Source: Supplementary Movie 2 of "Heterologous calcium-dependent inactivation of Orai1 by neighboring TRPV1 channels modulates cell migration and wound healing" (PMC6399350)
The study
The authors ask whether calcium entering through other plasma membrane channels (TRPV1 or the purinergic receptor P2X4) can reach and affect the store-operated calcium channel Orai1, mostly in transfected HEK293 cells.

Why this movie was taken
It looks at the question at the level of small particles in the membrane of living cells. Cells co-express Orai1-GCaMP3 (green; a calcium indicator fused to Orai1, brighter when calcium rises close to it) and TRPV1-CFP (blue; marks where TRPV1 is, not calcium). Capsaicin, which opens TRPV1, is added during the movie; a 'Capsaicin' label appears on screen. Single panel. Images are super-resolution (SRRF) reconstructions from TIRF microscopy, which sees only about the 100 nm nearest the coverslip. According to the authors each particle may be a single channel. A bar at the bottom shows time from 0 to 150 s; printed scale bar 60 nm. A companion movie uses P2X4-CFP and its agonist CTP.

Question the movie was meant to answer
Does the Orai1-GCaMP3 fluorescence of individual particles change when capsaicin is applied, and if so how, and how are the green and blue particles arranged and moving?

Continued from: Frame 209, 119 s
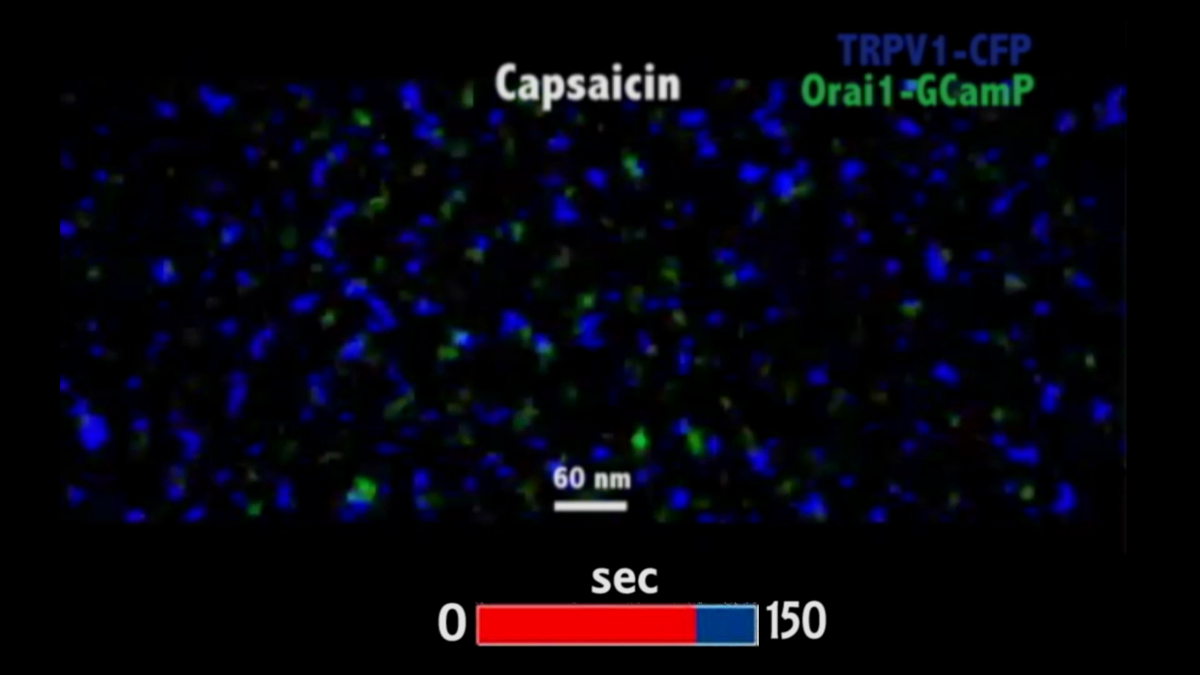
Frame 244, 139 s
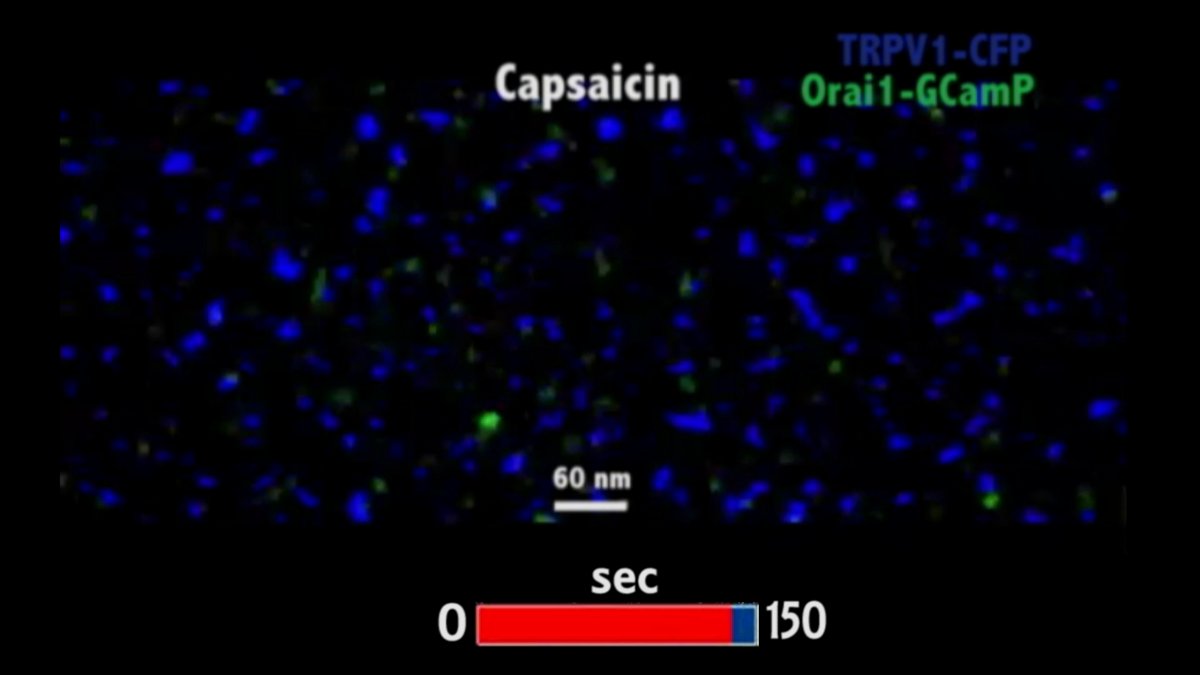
Calcium near Orai1 falls most of the way back toward its pre-capsaicin level, although capsaicin is still indicated. Orai1-GCaMP3 holds at about half of its rise from 119 to 123 s, eases down through 128 s, and then thins out to a mostly faint scatter by 136 and 139 s, where about a fifth of the rise remains. Single views differ by small amounts on the way down, but no recovery interrupts the decline.

TRPV1 desensitization, with pumps clearing the calcium already inside, fits this gradual fall. Bleaching of the calcium-bound sensor would look much the same and cannot be separated from it here. TRPV1-CFP remains widespread and has dropped only slightly. In HEK293 cells elsewhere, TRPV1 begins to leave the surface only about 10 minutes after capsaicin [PMC8395219], so reduced channel activity is likelier than channel loss.

At 139 s one bright Orai1 particle sits in a gap and another beside a TRPV1 spot, while most TRPV1 patches have no visible Orai1 signal. As before capsaicin, isolated bright particles do not show continued transfer.

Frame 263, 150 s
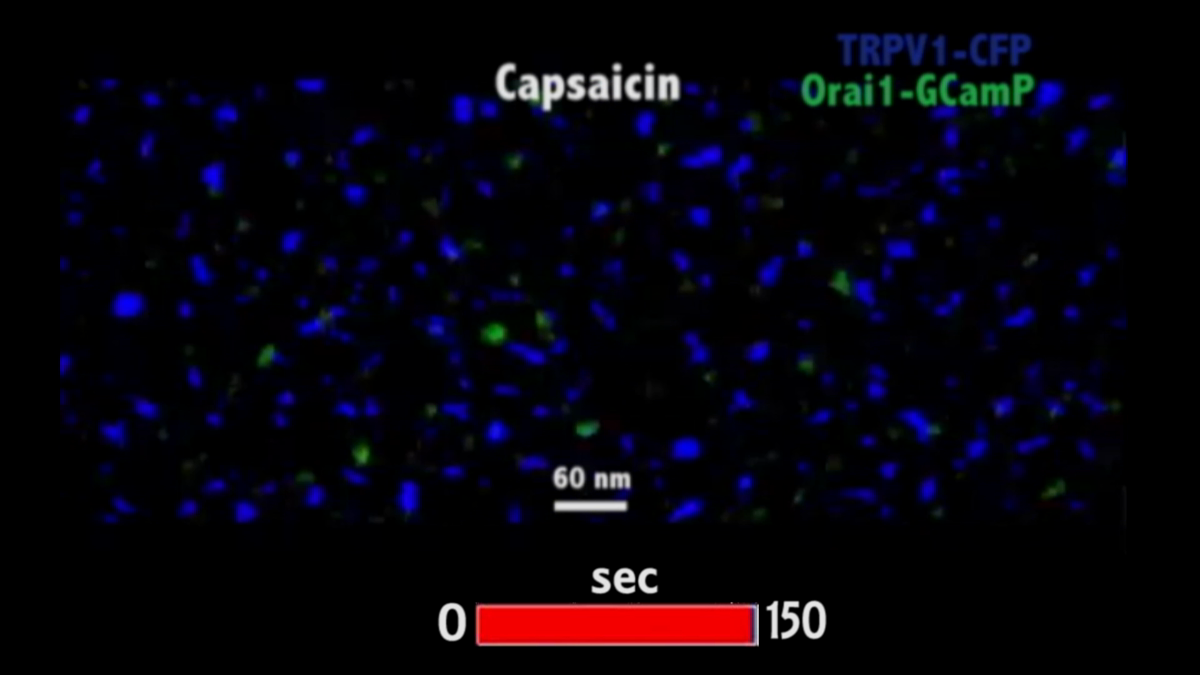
Calcium near Orai1 stays low to the end of the movie, although capsaicin is still indicated. The 139 s view is held to 141 s, and the five that follow show a thinning, mostly faint scatter of Orai1-GCaMP3 with no second rise. At the end about a sixth of the capsaicin-induced rise remains, roughly twice the pre-capsaicin signal. The response therefore looks transient but not fully over, which fits largely desensitized TRPV1 with pumps holding calcium down, although sensor bleaching may make the remainder look smaller than it is.

At 150 s a few Orai1 particles stand out: one touches a TRPV1 spot, while the brightest lies in a gap close to TRPV1 patches. TRPV1-CFP is still widespread, and its slow loss to about half since the start matches that of P2X4-CFP in the companion movie, so bleaching explains it better than channel removal.

Overall, Orai1 particles brightened around capsaicin addition and then faded, mostly beside TRPV1 rather than on it and without traceable pairs. This supports TRPV1's calcium reaching Orai1 across short gaps, but the movie alone cannot exclude calcium from stores or through Orai1 itself, or show whether Orai1 gating changed.

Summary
Orai1 and TRPV1 are separate calcium-permeable channels in the plasma membrane. Stores and STIM1 control Orai1, while capsaicin opens TRPV1. GCaMP3 fused to Orai1 reports calcium close to Orai1, including calcium that entered through another channel.

Orai1-GCaMP3 dimmed before any drug, quickly to 15 s and then more slowly, reaching a steady fifth of its starting signal between about 41 and 66 s, through sensor bleaching, settling calcium or both. Signal rose slightly from 68–72 s and had tripled by 78 s, when capsaicin was first indicated. It peaked at about 89 s, eight times the pre-drug level and well above the first view, and stayed high through about 106 s, as expected if TRPV1's calcium was reaching Orai1. It then fell without rebound: half the rise was left at 119–123 s, about a fifth at 136–139 s, and about twice the pre-drug signal at the end. TRPV1 desensitization and calcium pumping probably ended the response, perhaps with sensor bleaching. TRPV1-CFP faded steadily to about half, as P2X4-CFP did in the companion movie, so bleaching is likelier than channel loss.

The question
The movie answers partly. As a population, visible Orai1-GCaMP3 particles went from about 13 per view (41–66 s) to more than 100 (84–106 s). Their average brightness rose only about 40%, so most of the change is particles becoming visible. Because the rise began 6–10 s before the label, its exact timing relative to the drug is uncertain. In the companion movie Orai1-GCaMP3 also dims at first, but stays flat after P2X4's agonist, so the later rise is not a general effect of adding an agonist.

Orai1 signals lay mostly beside TRPV1 or in gaps. Overlap was modestly above chance both before and after capsaicin, so the drug did not create it. Both patterns changed in whole-field steps about every two seconds with almost no carry-over, so neither the brightness of one particle over time nor its motion can be followed. The movie supports calcium from TRPV1 reaching Orai1, but does not exclude calcium from stores or through Orai1 itself.

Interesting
1. The calcium rise was transient although capsaicin remained indicated, but it took over 30 s to halve, against about 5 s for capsaicin current in calcium-bathed HEK293 cells elsewhere [PMC3279049]. Gradual drug arrival, slow calcium clearance, residual entry or sensor bleaching could explain the difference. I am sure of the fade, less of its cause. Test with calmodulin-insensitive TRPV1, a second capsaicin pulse, and ionomycin at the end to check for bleaching.

2. At the peak, Orai1 far from TRPV1 spots was as bright as Orai1 beside them. Calcium from many channels may merge into a shared pool, rather than pass within fixed pairs. Confidence is moderate, because SRRF affects spacing. Compare brightness with distance to TRPV1 with the slow buffer EGTA or fast BAPTA loaded, in calcium-free medium, and with pore-dead Orai1 to remove its own entry.

3. TRPV1 spots look too crowded: if the scale bar is right, about 550 occupy each square micrometre, with nearest neighbours some 27 nm apart, closer than the roughly 60 nm SRRF has resolved in live cells [PMC4990649]. The scale may be wrong, or many spots may be created by reconstruction and not be single channels. Confidence is moderate that something is off, low as to which. Count photobleaching steps, measure current density and recheck the scale.

